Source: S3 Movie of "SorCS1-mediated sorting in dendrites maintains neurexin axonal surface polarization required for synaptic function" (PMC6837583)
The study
The authors ask how cultured cortical neurons deliver the synaptic adhesion molecule neurexin-1α (Nrxn1α) to the surfaces of axon and dendrites. They use the RUSH system: a hook (streptavidin-KDEL) holds tagged Nrxn1α in the endoplasmic reticulum (ER) until added biotin frees it, so that it enters the secretory pathway in a synchronised way.

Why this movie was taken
It shows Nrxn1α at a late time after release; a companion movie shows an earlier time (22 min). A live wild-type rat cortical neuron, 10 days in culture, expresses the hook and SBP-EGFP-Nrxn1α. It was in biotin for 1 h 55 min before filming. Single panel, spinning-disk microscope, one image per second for 120 s; the printed clock counts from the start of filming. EGFP-Nrxn1α is in inverted grayscale, so darker means more signal. The axon, identified by live staining for Neurofascin (axon initial segment marker, not shown here), is labelled in red in the first frame. Scale bar 20 µm.

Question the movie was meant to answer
About two hours after release, is Nrxn1α in moving or stationary vesicles, in which neurites, and in which direction do they travel?

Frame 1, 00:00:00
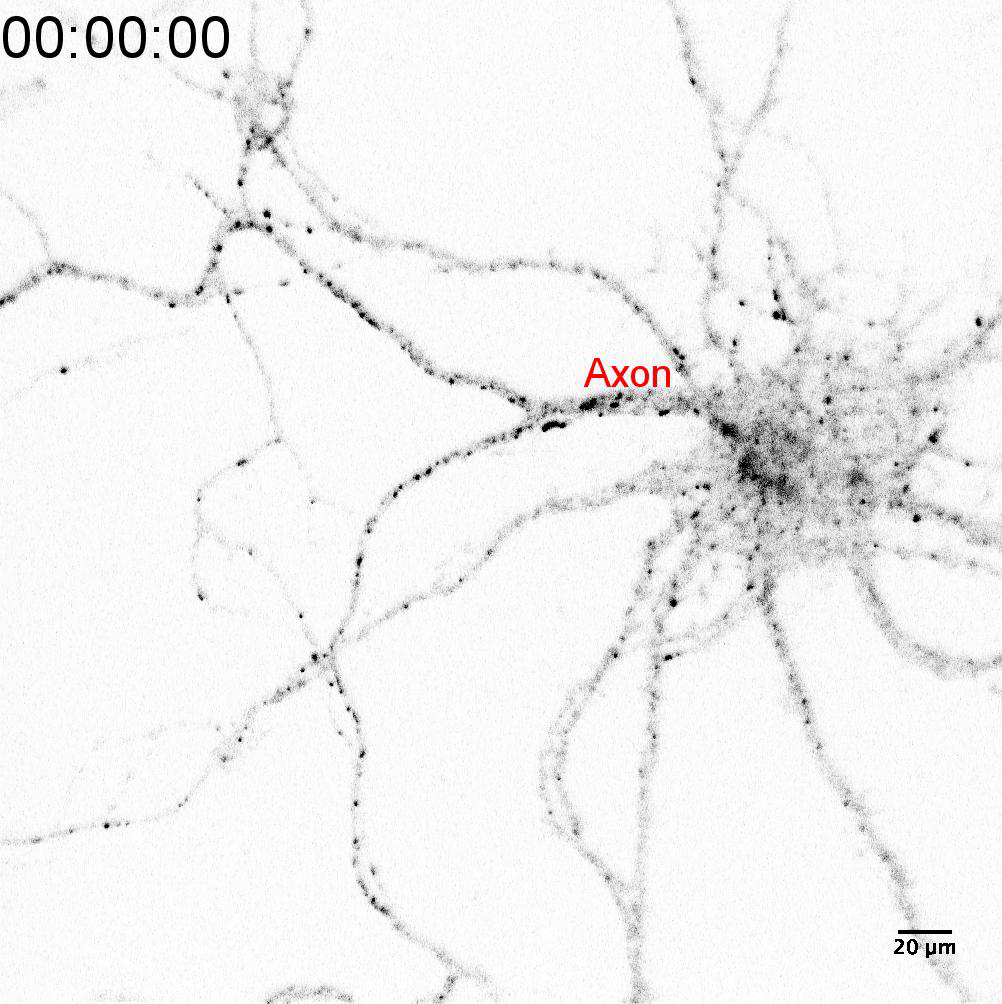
This cortical neuron must supply neurexin-1α, a membrane protein made in the ER, to both its axon and its dendrites. Until biotin was added, the streptavidin-KDEL hook held EGFP-Nrxn1α in the ER. Freed protein normally passes through the Golgi and leaves in carriers that motors pull along microtubules. From other work, axonal microtubules point almost uniformly plus-end out, so kinesins drive export and dynein drives return, whereas dendritic microtubules are mixed. The movie asks whether carriers still run at this late stage, in which neurites and which way.

Nearly two hours after release, much Nrxn1α has already left the cell body. Discrete puncta line the axon and its branches far from the soma, and sparser puncta sit over a fainter, continuous signal in the dendrites. That continuous signal could be surface protein or residual ER cargo. A dense patch remains in the soma, probably Golgi cargo still being sorted, though no Golgi marker confirms it. The proximal axon holds the most intense, elongated accumulations, which could be clustered carriers or larger endosomes.

EGFP marks all Nrxn1α, so outbound carriers and endocytosed protein look alike here. Only the coming frames can separate moving vesicles from stationary ones.

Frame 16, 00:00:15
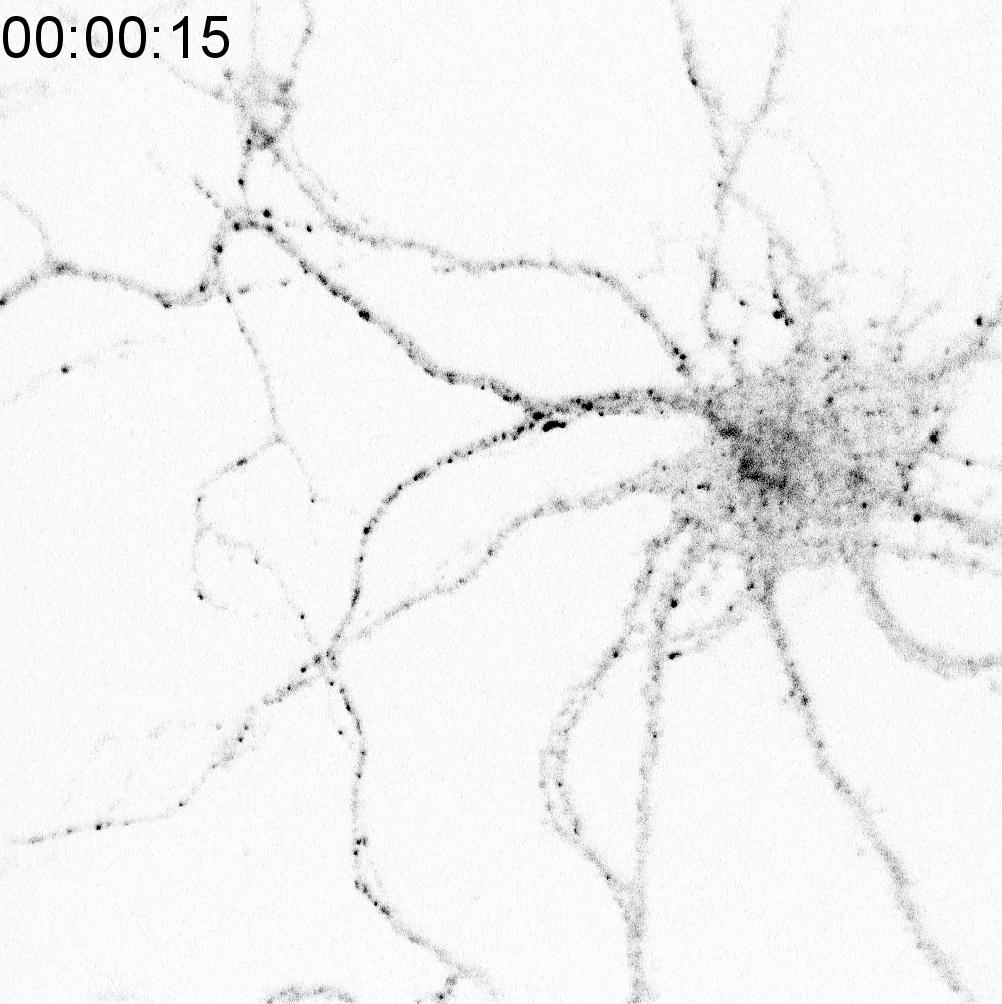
The axon carries Nrxn1α mainly outward nearly two hours after release, but some of its load turns back. In the proximal shaft, part of an intense cluster breaks away at about 4 s and runs some 18 µm to the fork by 15 s, averaging 1.6 µm/s, while the rest stays behind almost in place. Kinesins probably pull it toward microtubule plus ends. The printed scale bar would make this soma about 50 µm wide, so absolute distances and speeds may be two- to threefold too large.

Nearer the soma, an elongated cargo slides several micrometres back toward the cell body in the first 6 s and disperses, and a smaller punctum slips out of the shaft into the soma by 8 s. In the lower branch, another punctum backs up about 12 µm before turning outward at 9 s. Such reversals suggest that dynein competes with kinesin on the same cargo. In the long dendrite below the soma, a faint punctum also runs inward, about 40 µm by 13 s.

The elongated body beside the fork and bright puncta in several dendrites hold position, so these could be docked or endosomal pools. The dense somatic patch persists, consistent with a remaining supply of cargo.

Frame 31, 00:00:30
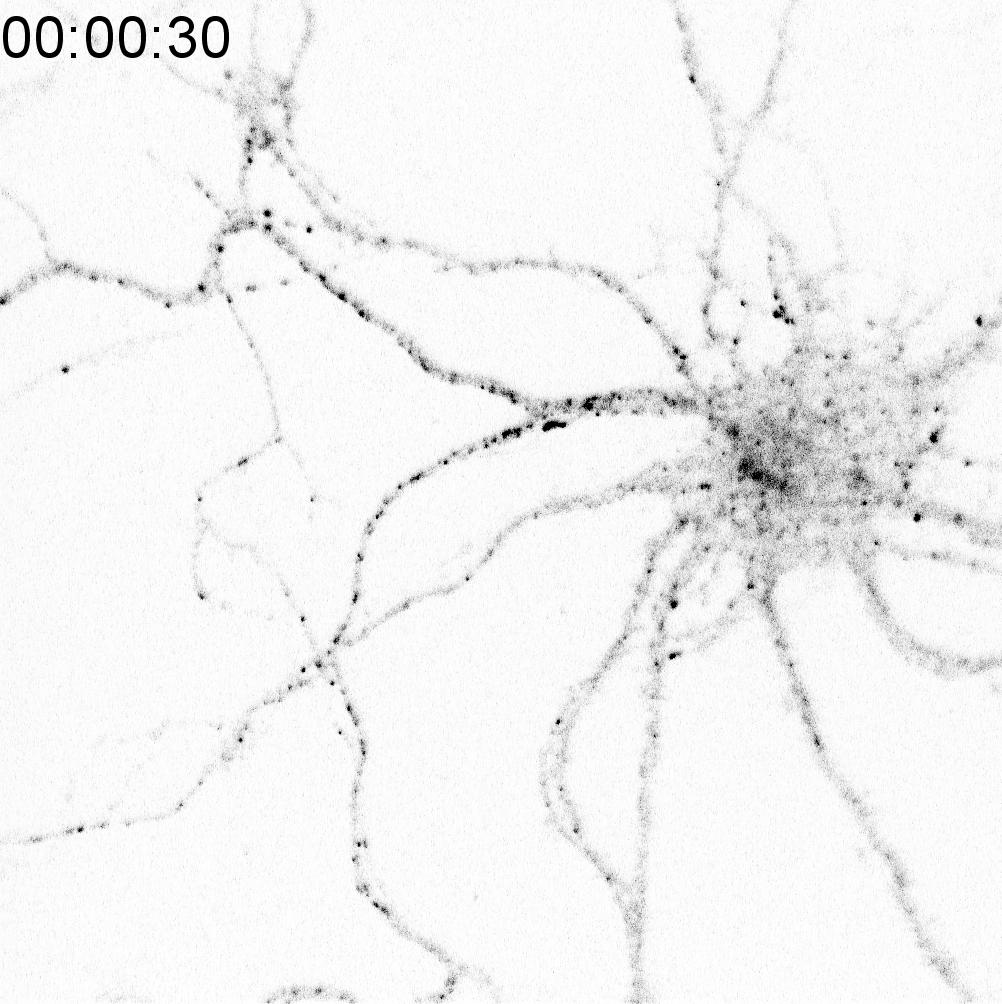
Dendrites move Nrxn1α carriers in both directions, so late transport is not confined to the axon. In one process below the soma that looks dendritic, a bright punctum holds still until about 17 s, then advances about 28 µm away from the cell body by 28 s, averaging 2.5 µm/s by the printed bar. This sustained run fits motor transport rather than diffusion. In the long dendrite leaving the underside of the soma, the faint punctum that was already heading inward continues, to roughly 30 µm from the soma by 27 s, while a brighter punctum there jumps some 15 µm outward at 22–28 s. Dendritic microtubules point both ways in about equal numbers [PMC5746200], so either kinesin or dynein could drive either run, and the cargo could be secretory or endosomal.

In the axon, the intense cargo that reached the fork continues into the lower branch and slows there, and a second carrier crosses the shaft toward the fork at about 1.6 µm/s. Two puncta in the lower branch slip back by less than 10 µm. The punctum just before the fork and the elongated body beside it hold their positions, as do several bright dendritic puncta. Moving and stationary pools therefore share the same neurites.

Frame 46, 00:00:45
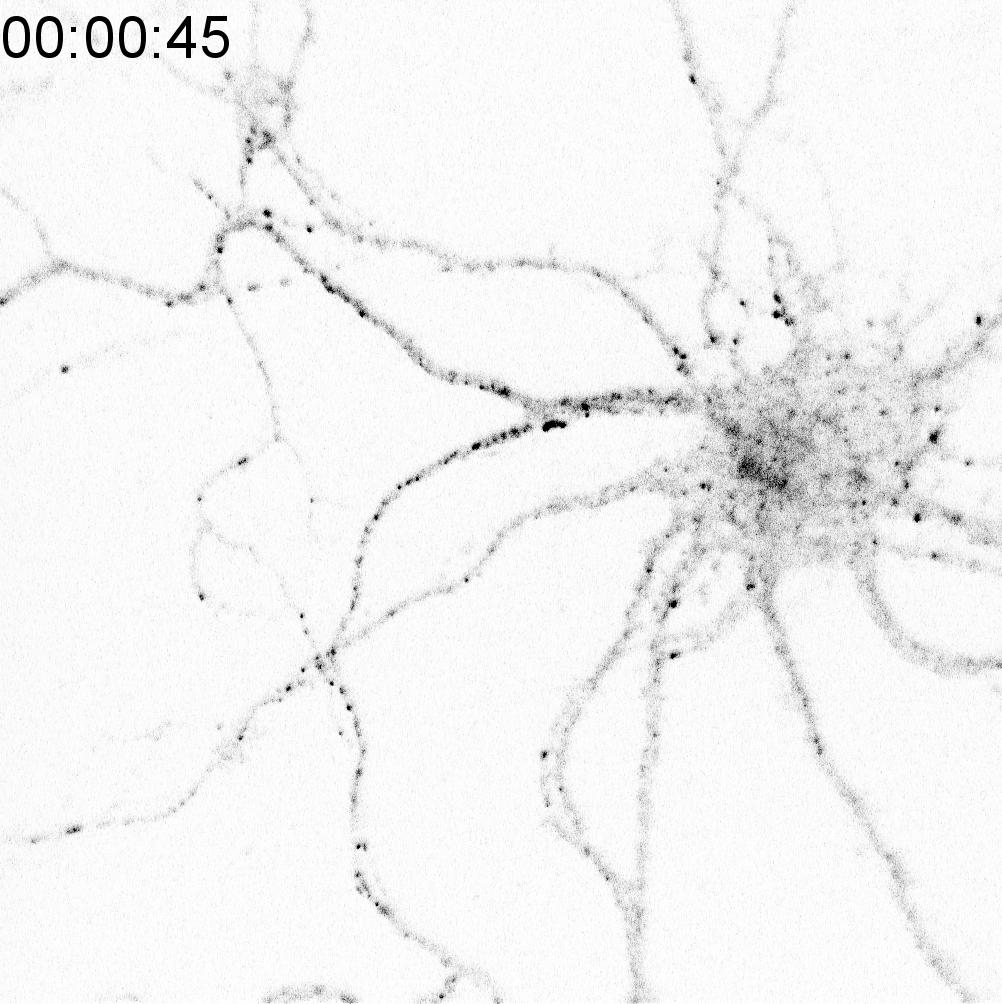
The axon now feeds Nrxn1α into both branches. A carrier crosses the fork and enters the upper branch, covering about 34 µm from 30 to 43 s at roughly 2.6 µm/s by the printed bar, and joins puncta near the branch's base. In the lower branch, the intense cargo creeps until about 39 s, then runs some 10 µm outward by 45 s. Changes of pace like this fit motors engaging and letting go, or an opposing dynein load being released.

The stretch just before the split empties of puncta by 45 s as these cargoes leave. The shaft as a whole loses only about 6% of its punctate signal relative to the rest of the neuron, so the soma is not clearly failing to replace what leaves. Individual carriers in the crowd cannot all be followed, so some return traffic could be hidden.

In the curved dendrite below the soma, one punctum runs about 13 µm outward at 34–39 s and then slips back a few micrometres, as expected where microtubules of both polarities, or opposing motors, are available. The punctum just before the fork, the elongated body and several bright dendritic puncta remain in place, evidence of a persistent stationary pool. The somatic patch also persists, so the source, if it is Golgi, is not yet empty.

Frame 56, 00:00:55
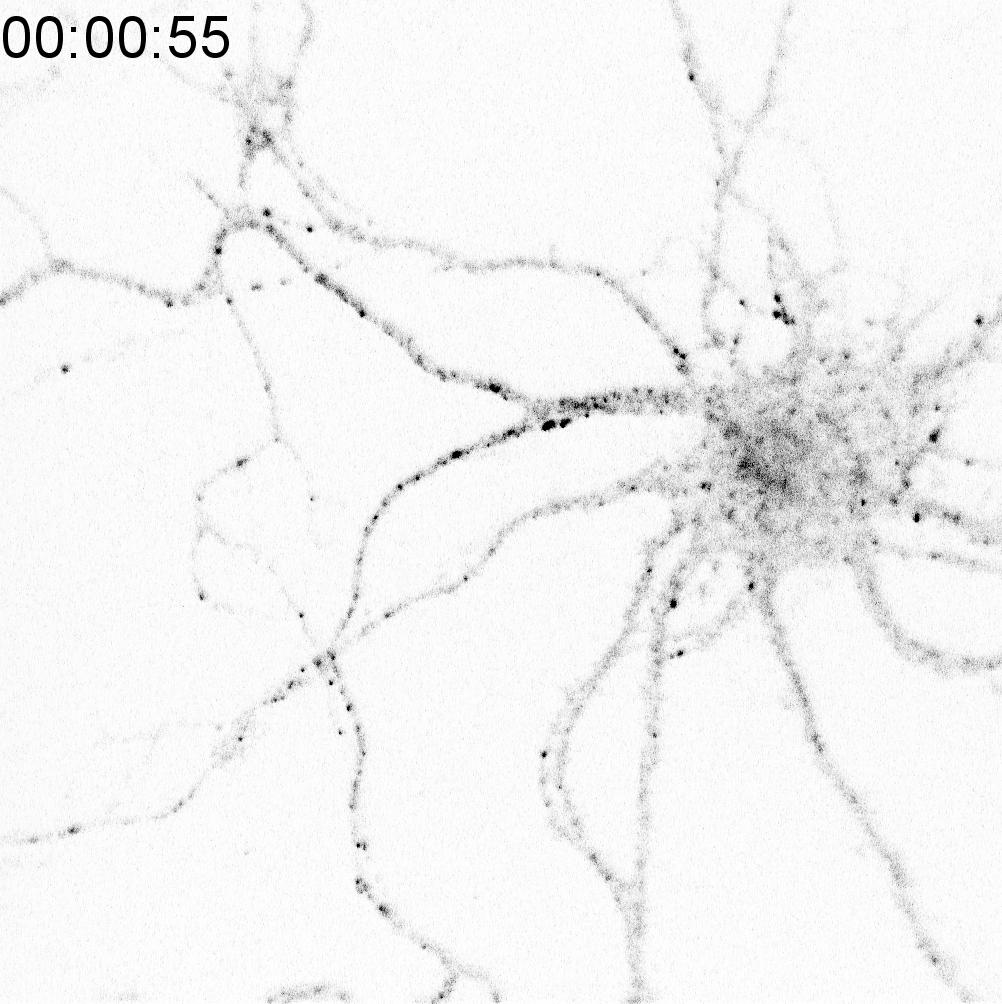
The axon redistributes its Nrxn1α over these ten seconds rather than visibly gaining more. Puncta crowd within the shaft before the fork, but the punctate signal of the shaft as a whole stays level with the rest of the neuron. The crowd could therefore be cargo already in the shaft that is held up near the branch point, and no carrier can be followed out of the soma to show fresh loading. Some of it could also be cargo returning from the branches.

Beyond the fork, the intense cargo in the lower branch keeps advancing, by about 8 µm at 0.8 µm/s by the printed bar, roughly half the speed of its preceding run, perhaps because motors pause or oppose each other. In the upper branch, intense puncta gather near the base and nearly stop.

The elongated body beside the fork separates into two parts from about 50 s while staying in place. It may be an endosome dividing, or two adjacent organelles moving apart. Bright dendritic puncta mostly hold still. The somatic patch keeps its contrast against the surrounding soma, so there is no sign yet that this supply is emptying.

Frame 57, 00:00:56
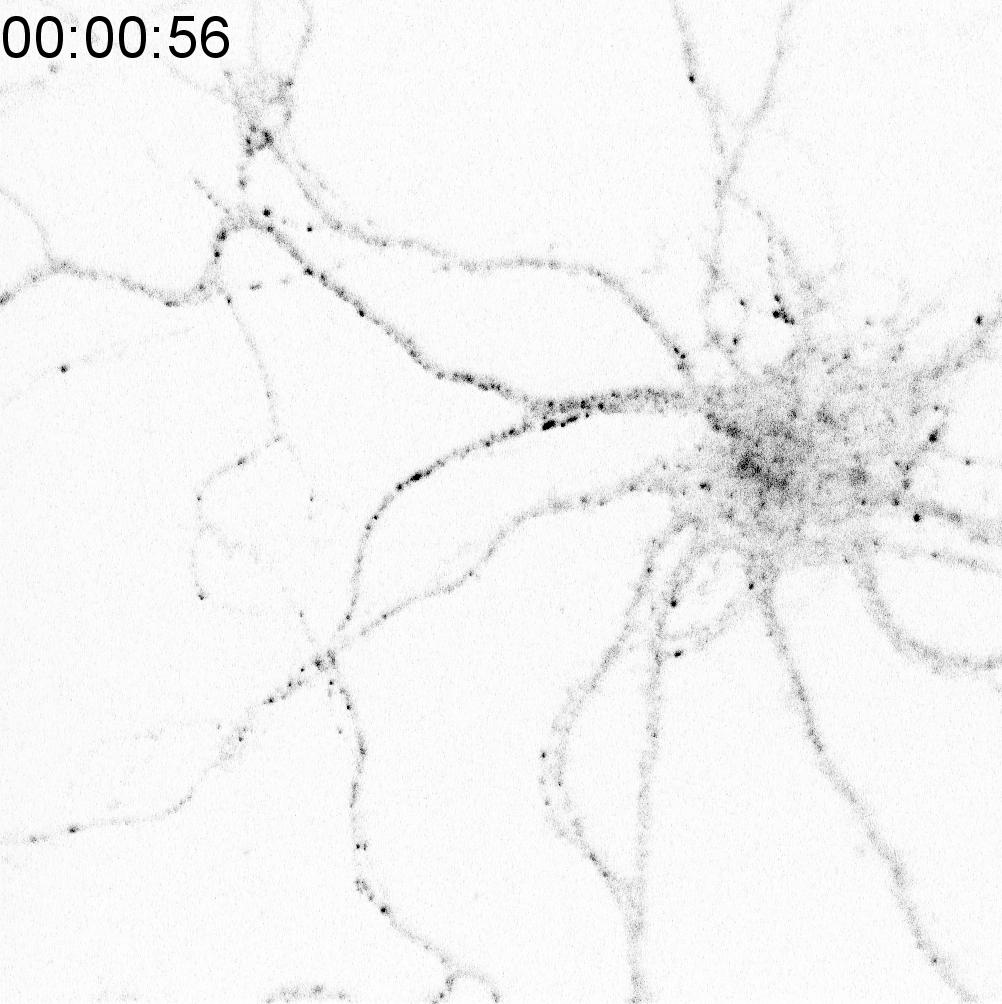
A gap in the recording probably separates this frame from the last, so the neuron has had much longer than a second to move its Nrxn1α. Moving puncta throughout the axon change place at once, by about as much as they normally do in 10–15 s, and the background dims in the same step. The intense cargo in the lower branch lies some 15 µm farther out by the printed bar, which at its preceding pace of about 0.8 µm/s would have taken nearly 20 s if it is the same carrier. The intense puncta just beyond the fork in the upper branch have also left their places. No speed can be taken across this step, although the changes fit continuing outward transport.

The gap makes the stationary pool stand out. Bright puncta in dendrites near the soma hold their positions across it, so they stayed docked for longer than the clock shows. The body beside the fork also stays, but its part nearer the soma is now a drawn-out chain, favouring several adjacent organelles or a tubule over simple division. The somatic patch remains distinct.

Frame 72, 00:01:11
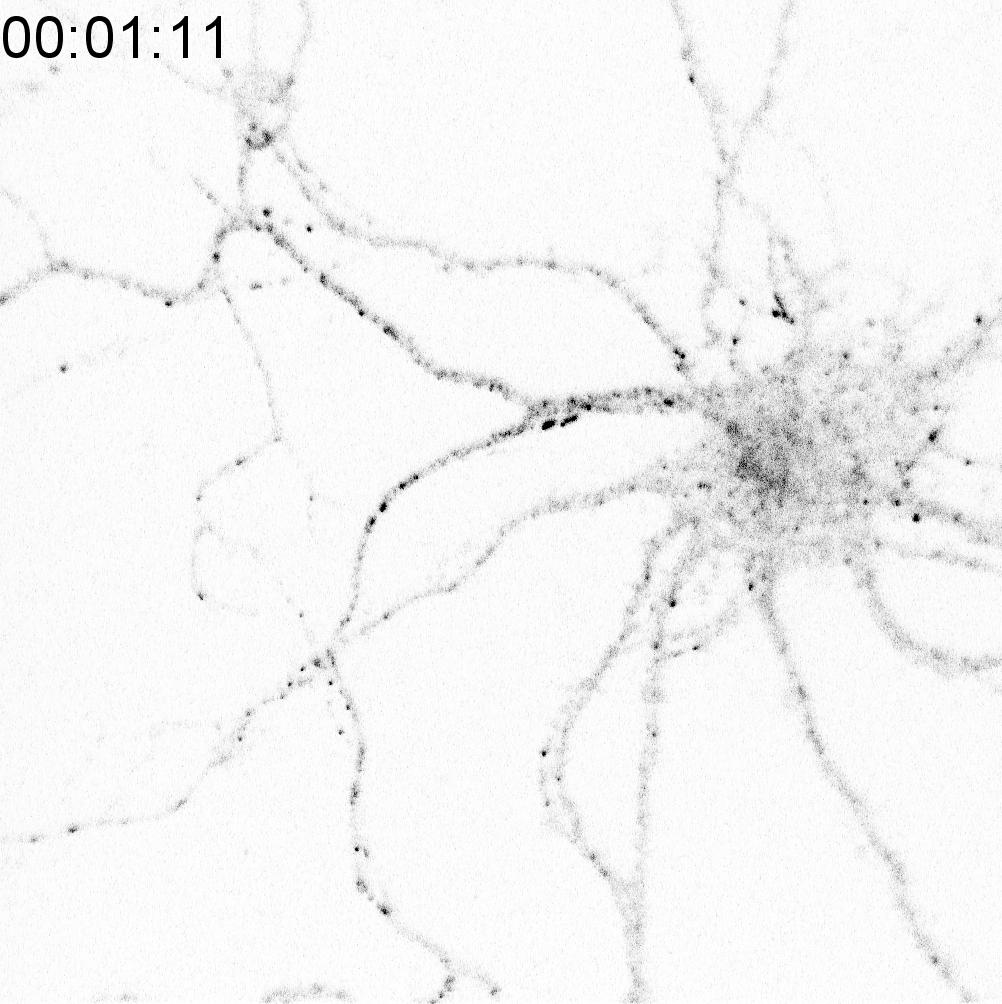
The soma loads new Nrxn1α into the axon here, with one carrier traceable across the entry point. A bright punctum at the soma–axon boundary crosses into the shaft and moves about 20 µm outward between 56 and 71 s, at a steady 1.4 µm/s by the printed bar. This is direct evidence that cargo from the soma, not only returning cargo, supplies the shaft. It is probably kinesin-driven, though a new secretory vesicle and a recycled endosome would look the same.

In the lower branch, the intense elongated cargo runs about 15 µm outward by 63 s, at about 2 µm/s, and then nearly halts, gaining only some 3 µm by 71 s. Such stop-and-go movement fits motors detaching, opposing motors engaging or temporary docking, so some "stationary" puncta may only be paused carriers.

The axon also sends cargo back. In the distal upper branch, a punctum travels around the bend toward the soma, about 15 µm by 71 s at 1 µm/s, presumably pulled by dynein and perhaps an endosome. Return traffic therefore exists, although it is sparser and fainter than export. The two bodies beside the fork remain in place, the former chain now compact, and several bright dendritic puncta also hold still.

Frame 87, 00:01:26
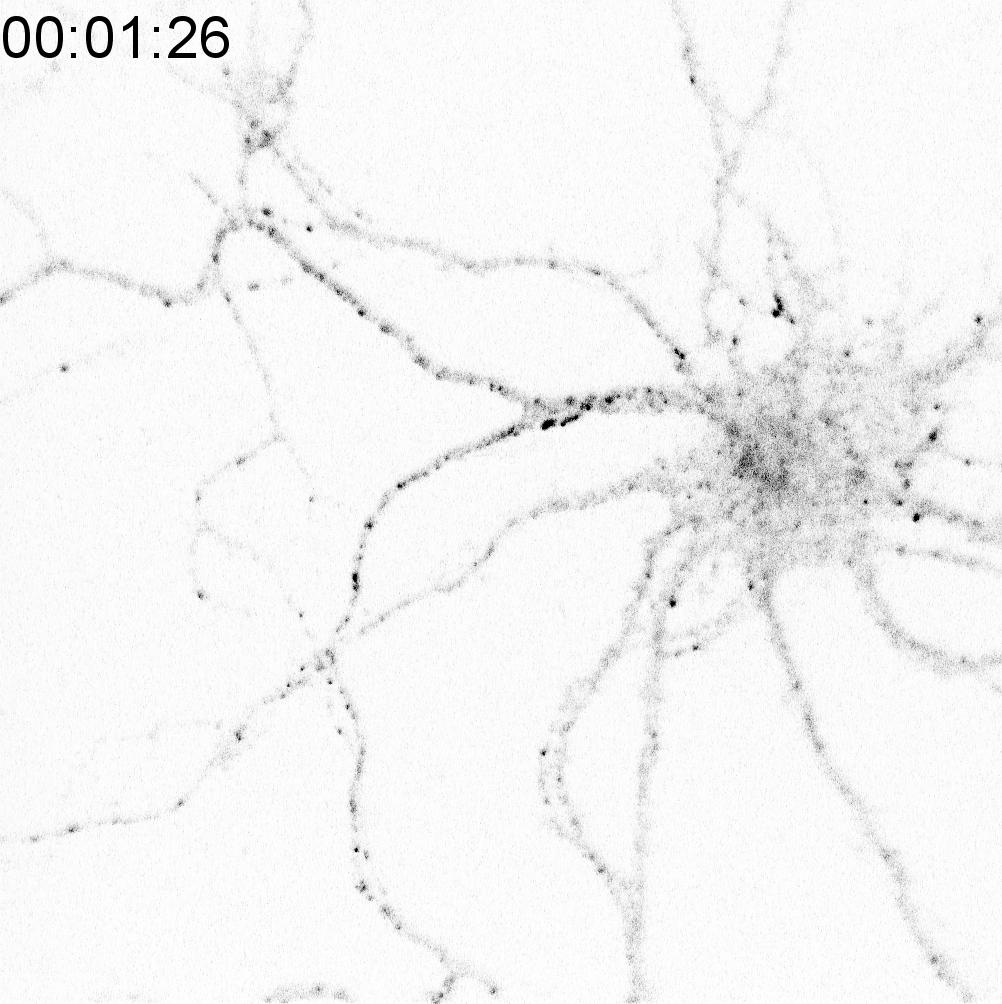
The axon's lower branch resumes outward transport, showing that the carrier which had nearly halted was paused rather than permanently docked. From about 72 s the intense cargo moves off at 1.6 µm/s and speeds up to over 2 µm/s after 79 s, gaining nearly 30 µm in all by the printed bar. The restart is expected if kinesins re-engage or an opposing dynein load is released; neither motor is visible here. The cargo stretches and compacts on the way, so it may be several vesicles travelling together or one tubular organelle.

Nearer the soma, the carrier that had just entered the shaft continues outward at about 1.5 µm/s and nears the stationary punctum before the fork by 86 s. The shaft's entry zone is slightly sparser behind it, a weak hint of uneven loading.

Traffic toward the soma continues as well. The returning punctum in the upper branch covers another 20 µm at about 1.5 µm/s, passing outbound cargo on the way. In the curved dendrite on the far side of the soma from the axon, a punctum runs some 25 µm inward. The two bodies beside the fork and several bright dendritic puncta stay put, supporting a longer-lived stationary pool.

